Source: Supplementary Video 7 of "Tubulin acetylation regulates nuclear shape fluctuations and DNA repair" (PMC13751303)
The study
The authors damage DNA in cultured human cells with drugs or ionizing radiation and study how microtubules, the mechanics of the nucleus and the repair of DNA double-strand breaks relate to one another.

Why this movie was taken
It is part of the basic description of the nucleus in living cells after DNA damage. A single nucleus of a non-transformed human retinal epithelial cell (RPE-1) is shown after 24 h of 2 µM cisplatin, a drug that crosslinks DNA and leads to double-strand breaks. Cyan is H2B-GFP, a fluorescent histone that marks chromatin. The dashed white line is the outline of the nucleus in the first frame, kept as a fixed reference. Spinning-disk confocal z-stacks were taken every 30 s for 10 min (21 frames); the movie is probably a projection of them, but this is not stated. One panel, no untreated control; no clock or scale bar in the frames seen.

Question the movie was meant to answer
Does the outline of the nucleus stay the same over 10 min in a cisplatin-treated cell, or does it change, and if so where and for how long?

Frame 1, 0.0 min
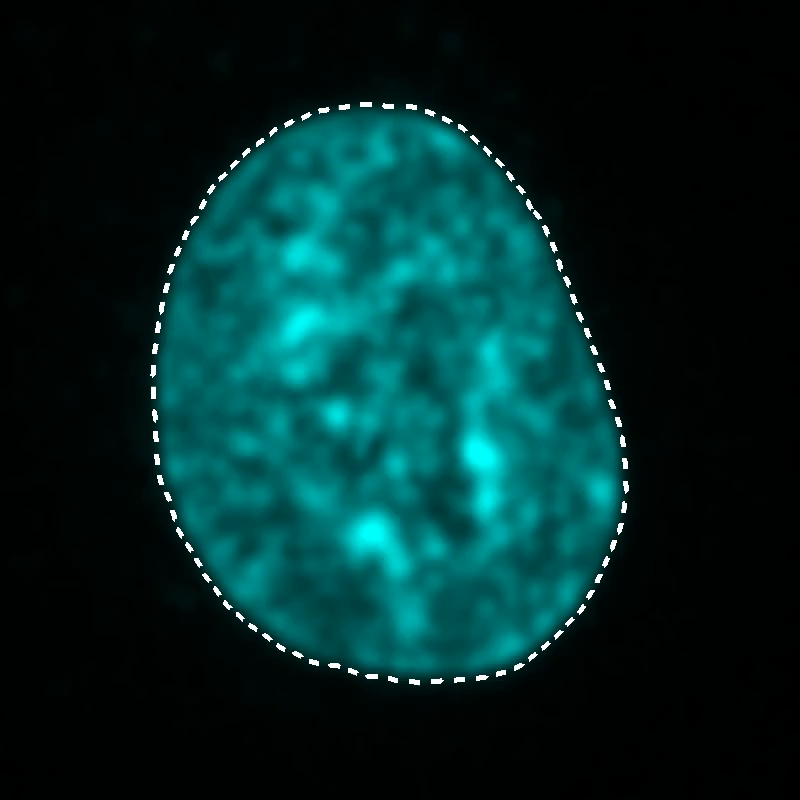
This is the interphase nucleus of an RPE-1 cell, where DNA wrapped on histones fills a compartment bounded by the nuclear envelope. Under the envelope's two membranes lies the lamina, an elastic mesh that, with the chromatin tethered to it, resists deformation. From other work, LINC complexes span the envelope and couple it to actin and microtubules, so the nuclear outline reflects a balance between cytoskeletal push and pull and the stiffness of lamina and chromatin. Cisplatin crosslinks can become double-strand breaks, notably when replication forks meet them. The movie asks whether, after 24 h of drug, that balance holds steady or the edge moves; H2B-GFP reports only chromatin, so the envelope and cytoskeleton must be inferred.

At the start the nucleus is intact: chromatin fills a smooth, rounded, egg-like outline with one flatter flank, without condensed chromosomes, apoptotic fragments or an obvious bleb. H2B is uneven, with compact, bright domains, probably heterochromatin, among paler regions, some perhaps nucleoli. Breaks cannot be seen with this marker. The flatter side may reflect local force, but one frame cannot show that. The edge fits the dashed reference because it was drawn here, so later departures will mean deformation, or whole-nucleus drift or rotation if the entire outline shifts together.

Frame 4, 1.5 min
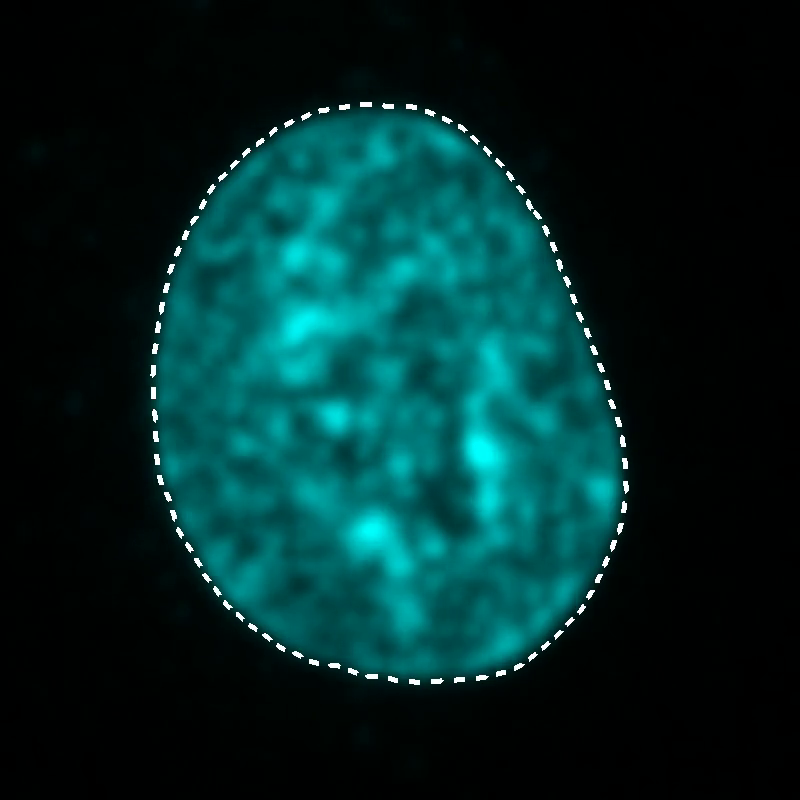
The nucleus holds its shape through the first 1.5 minutes: the chromatin edge stays against the reference all round, including the flatter flank, with no clear dent, bulge or shift of the whole outline. Forces on the envelope are therefore either balanced here or too weak or brief to bend it measurably at 30 s sampling. This does not mean the cytoskeleton is idle, since a stiff lamina and chromatin can absorb fluctuating loads.

Inside, the compact H2B domains keep their arrangement, and only small changes in position and contrast appear among them. That fits chromatin as a connected, tethered polymer that jiggles locally, though slight changes in focus or projection could contribute. Such motion cannot be assigned to break repair, because H2B does not mark damaged sites.

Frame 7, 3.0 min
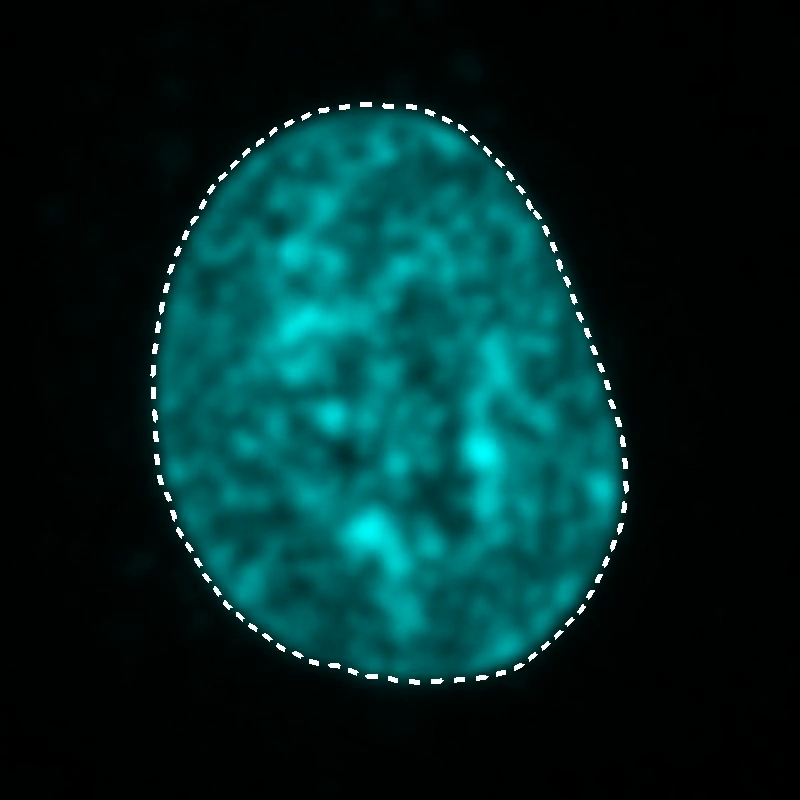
The nucleus still holds its shape at 3 minutes, with no dent anywhere. The one departure is slight: between 2 and 3 minutes the flatter flank eases outward by a little under 1% of the nuclear length. That flank therefore gives a little, perhaps as a load on it relaxes or as the nucleus tilts slightly, but its flatter form remains and is probably a standing feature of this nucleus.

The compact chromatin domains keep their places relative to each other and to the edge, including the one just inside the most curved side, so the nucleus is neither drifting nor rotating appreciably. In other cells, microtubule motors pulling on LINC complexes can turn the nucleus; any such forces here are too small or too balanced to show. Finer chromatin does remodel: a small H2B-poor patch near the middle of the nucleus has become darker and wider by 3 minutes, probably as chromatin spreads apart there, though focus could add to it. So far, 24 h of cisplatin has not made this nucleus visibly unstable on a scale of minutes.

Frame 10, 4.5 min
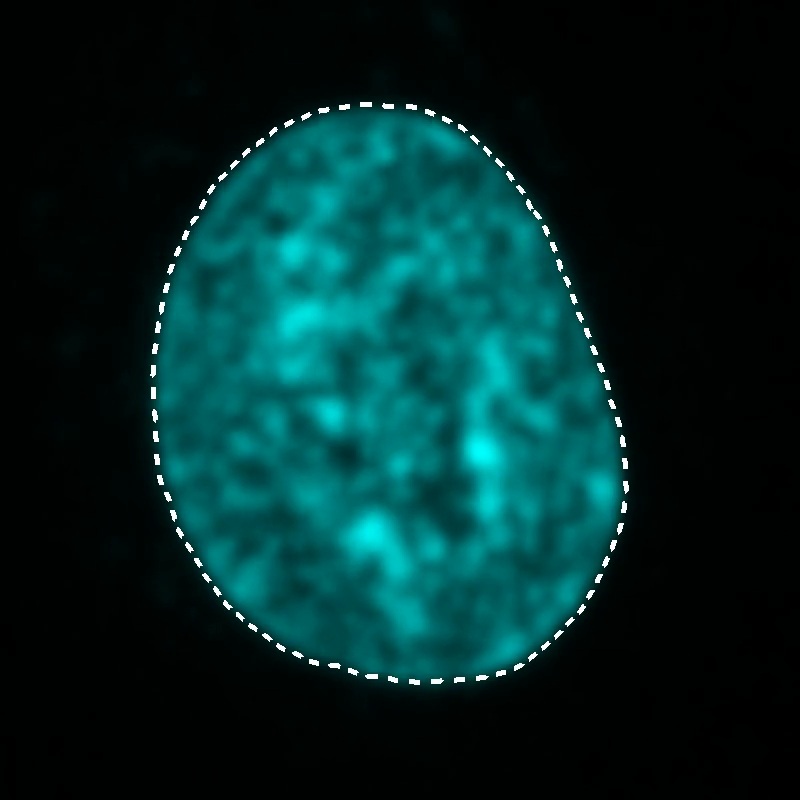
The nucleus keeps its shape through 4.5 minutes. No part of the chromatin edge dents and the outline does not shift as a whole. The flatter flank stays where it had eased outward, and the rounded end next to the curved side has moved out by a similar amount, still under 1% of the nuclear length. The projected nucleus is thus about 1% larger than in the first 2 minutes, which could be a small swelling, slight flattening of the nucleus or a focus change. The lamina and chromatin are still holding against whatever load the cytoskeleton applies, though the record is too short to rule out rare, brief deformations.

Inside, the large compact domains stay in register, so chromatin is not flowing or being pulled as a block. The central H2B-poor patch that opened by 3 minutes persists with little further change, so the chromatin there has rearranged locally rather than flickered, unless focus has shifted. Nothing links it to a break or to a force at the envelope.

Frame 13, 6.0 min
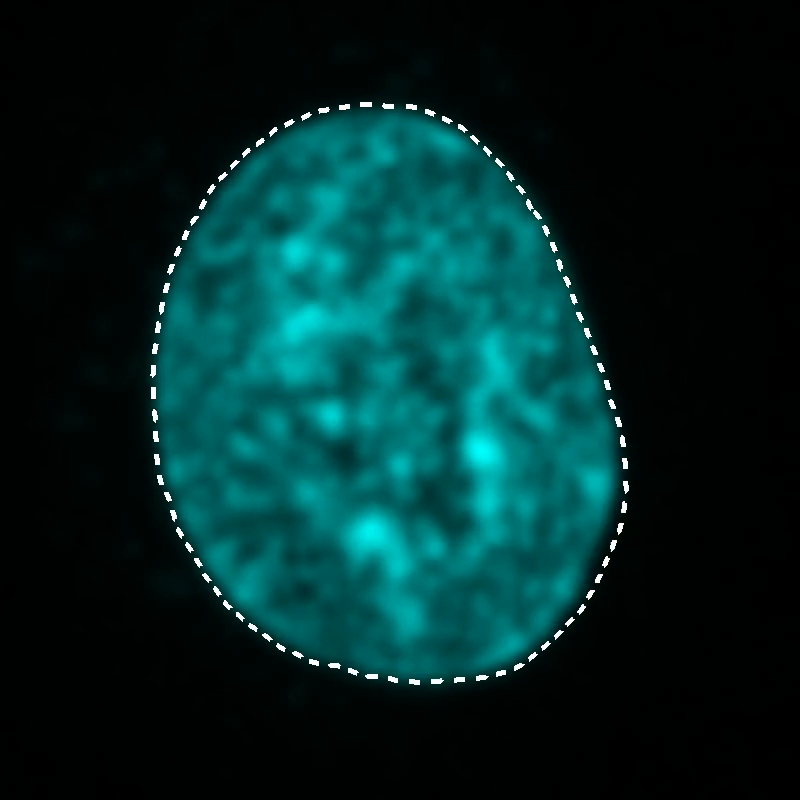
The nucleus now yields locally: its curved side, just past the end of the flatter flank, flattens inward. The edge begins to leave the reference at about 5 minutes, the gap is clear by 5.5 and wider at 6, so this is a progressive deformation over about a minute rather than flicker. The opposite side and the central compact domains stay in register, which argues against drift or rotation. The stability noted at 3 minutes was therefore only temporary.

The compact domain just beneath this edge moves inward with it, while deeper chromatin hardly shifts. Lamina-tethered chromatin is probably carried along with the envelope, and the strain fades within the softer interior. A local push by microtubules or actin outside could do this, as could loss of an outward pull through LINC complexes; neither is labelled. Chromatin retracting from an unmoved envelope, or a local tilt, cannot be excluded. The edge stays smooth, with no sign of chromatin spilling out.

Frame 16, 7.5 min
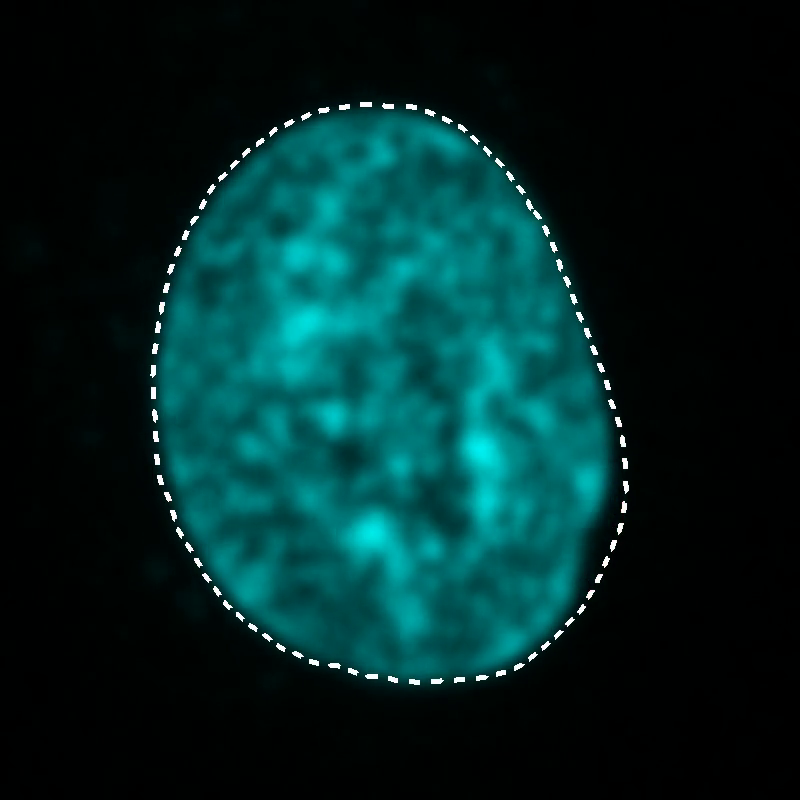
The nucleus goes from a local flattening to a true indentation. By 6.5 minutes its edge bends inward at a focused spot just past the peripheral compact domain, and this notch is already about as sharp as it will be in this interval. The dent reaches about 4% of the nuclear length by 7 minutes and keeps that depth at 7.5.

The dent does not simply deepen in place. From 6.5 minutes the edge on its far side, away from the flatter flank, moves back out, while the edge nearer the flank, with the peripheral domain, keeps moving in. The indentation thus shifts along the envelope toward the flank, as a load travelling along it would produce; spread of strain through the lamina is another possibility.

A concave kink favours a focused inward load over simple loss of outward pull. A microtubule bundle or actin fibre pressing on the envelope could do this, as could local buckling of the lamina. In HeLa nuclei before mitosis, transient inward kinks instead arose away from microtubule bundles and were linked to condensing chromatin [PMC10338514], so a pull from inside is also possible. Chromatin retracting beneath an unmoved envelope is not excluded.

The central compact domains and opposite side stay nearly in place. Chromatin stays confined, and nothing shows whether breaks lie there.

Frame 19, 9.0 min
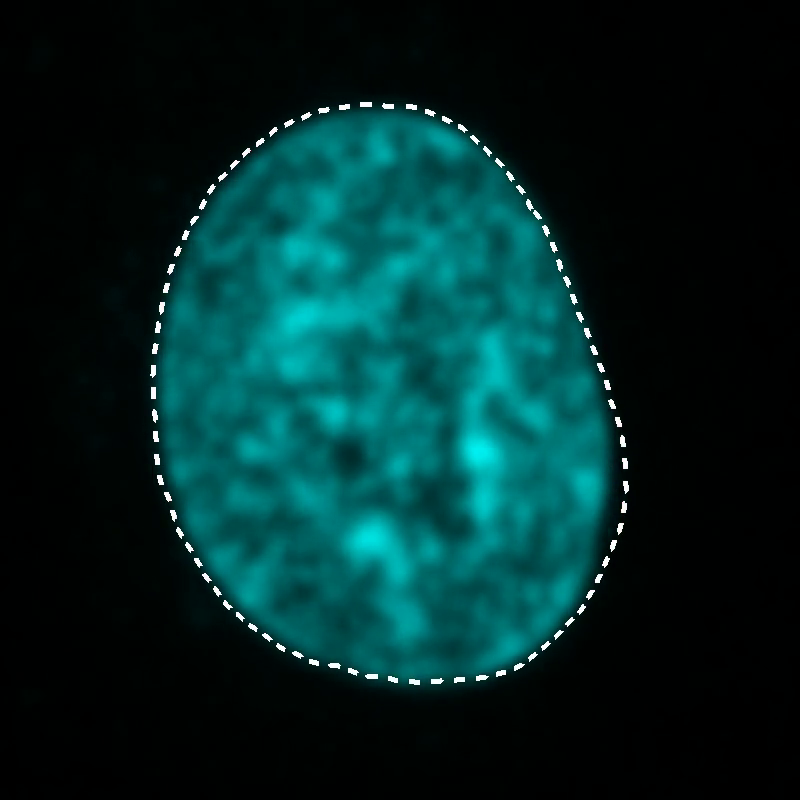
The nucleus starts to recover from its sharpest deformation, but later and less evenly than a simple spring-back. At 8 minutes the notch is nearly as deep as before, and at 8.5 the edge there is still plainly concave. By 9 its depth has fallen by about a third and the edge is almost straight, so the concave dent lasted a little over two minutes. This suggests that a local load was released or moved on, probably by a cytoskeletal bundle shifting or disassembling, with the lamina and tethered chromatin springing back. A reversible buckle, or release of an inward pull by chromatin, would look similar.

Recovery runs along the envelope. The edge on the dent's far side is close to the reference by 9 minutes, whereas the edge beside the peripheral domain, nearer the flatter flank, is most inward only at 8.5 and has barely moved back. The centre of the deformation has therefore continued to shift toward the flank. A moving load would do this; slower relaxation near the compact domain could add to it.

H2B-marked chromatin refills the notch while the central domains hold nearly still, so the recovery, like the dent, is mainly peripheral.

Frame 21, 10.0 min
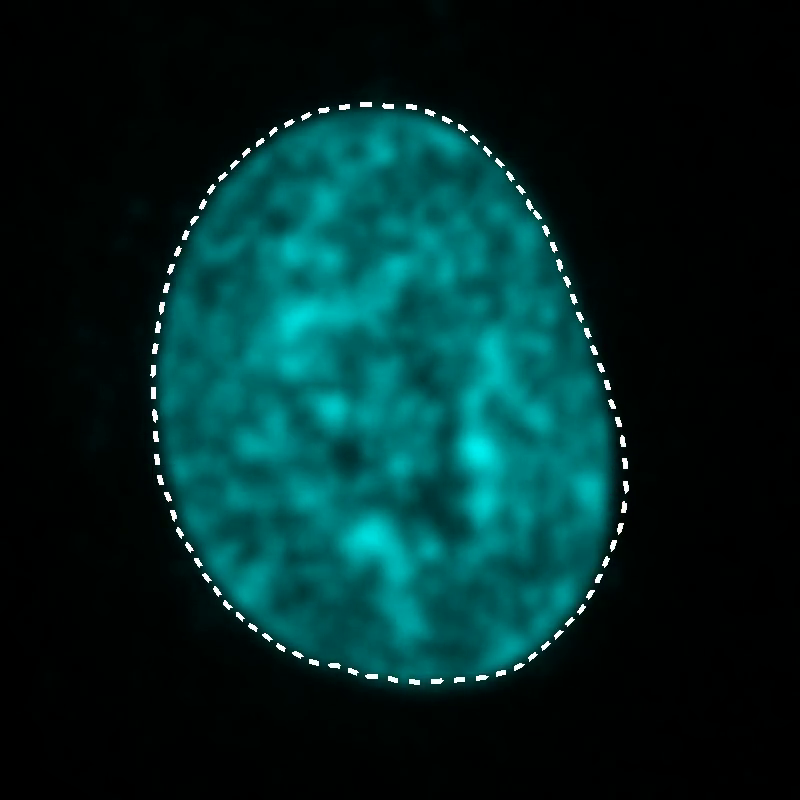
The nucleus keeps recovering. Between 9 and 10 minutes the edge where the notch had been becomes convex and regains about two thirds or more of its displacement, and the far side of the former dent is back at the reference. Beside the peripheral domain recovery has only begun: that edge has returned by about a quarter and still lies inside by roughly 2% of the nuclear length. The domain slides back along the edge, away from the flatter flank, and slightly outward, while the central compact domains hold nearly still, so this is local re-expansion, not drift of the nucleus. The rounded end next to the curved side now stands about 1% of the nuclear length outside its starting line, and the projected area is back to its starting value.

Each stretch of edge recovers after its own deepest point, and the stretch beside the domain reached that last. Its lag therefore need not mean a slower material: a load that moved along the envelope before easing would leave the same order, and viscoelastic relaxation may contribute.

Over 10 minutes, then, this outline was nearly steady for almost 5, dented on one side, and largely but not fully recovered. Such a reversible dent fits transient cytoskeletal pushing, but no filament is labelled, and without an untreated nucleus it cannot be attributed to cisplatin or linked to repair.

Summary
The nucleus keeps its shape because its lamina and tethered chromatin resist cytoskeletal loads passed through or pressed against the envelope. H2B-GFP shows only the chromatin side of that balance. In this RPE-1 nucleus, after 24 h of cisplatin, the chromatin edge followed its starting outline for almost 5 minutes, apart from outward easing of under 1% of nuclear length at the flatter flank and at one end. From about 5 minutes the curved side beyond the flatter flank moved inward. By 6.5 minutes it had sharpened into a notch beside a compact peripheral domain, which reached about 4% of nuclear length at 7 to 7.5, was still concave at 8.5 and nearly straight at 9. The dent shifted along the edge toward the flatter flank: its far side recovered from 6.5 minutes, while the edge beside the domain was deepest at 8.5 and remained about 2% inside at 10. The opposite side and central compact domains moved by no more than about 1%, so this was local deformation, not drift or rotation. Chromatin stayed confined, with no sign of rupture. A transient, possibly moving, push by microtubules or actin is probable, but neither is labelled. A pull by chromatin from inside, or chromatin retracting beneath an unmoved envelope, remains possible.

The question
The outline does not stay the same. The chromatin edge matches the reference closely at 0 and 3 minutes, lies inside it on one curved side at 6, is notched there at 7.5, and is convex again but still partly inside at 10. The notch lasted a little over two minutes; the wider inward displacement lasted at least five and had not ended when the movie did. The rest of the outline held to within about 1% of nuclear length. For this nucleus the movie answers clearly whether and where the outline changed, but only partly for how long. It does not show whether cisplatin caused the change, what force acted, or how common such events are. Cisplatin softened HeLa nuclei in other work, but the same study saw no softening in bone-marrow stem cells [PMC7797048], so softening cannot be assumed in these non-transformed cells.

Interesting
First, the dent travelled. Over about three minutes its centre shifted toward the flatter flank by roughly a tenth of the nuclear length, recovering behind as it deepened ahead. The shift is clear; the cause is uncertain. In a companion movie of another cisplatin-treated nucleus, the edge dented beside the centrosome as the centrosome moved along it, so a moving microtubule centre is a plausible source here. Labelled lamin, microtubules and centrosomes, plus brief nocodazole or actin inhibition in separate cells, could test this.

Second, the peripheral compact domain moved inward and slightly along the edge, toward the flatter flank, by 7.5 minutes. By 10 it had largely slid back along the edge but was still inward. Chromatin may be stretched or sheared near a dent while the interior is shielded. Rim chromatin did not brighten before the edge moved, which gives no support to condensing chromatin pulling it in, though 30 s sampling could miss this. Tracking labelled loci with lamin and 53BP1 would map strain and show whether breaks move too.

Third, the projected area rose by about 1% before the dent, fell to nearly 2% below its starting value at 8 minutes and was restored by 10, with no bulge large enough to offset the dent. The nucleus may have thickened vertically, lost water or tilted. This is a guess; the original z-stacks, with an envelope marker, could measure height and volume.

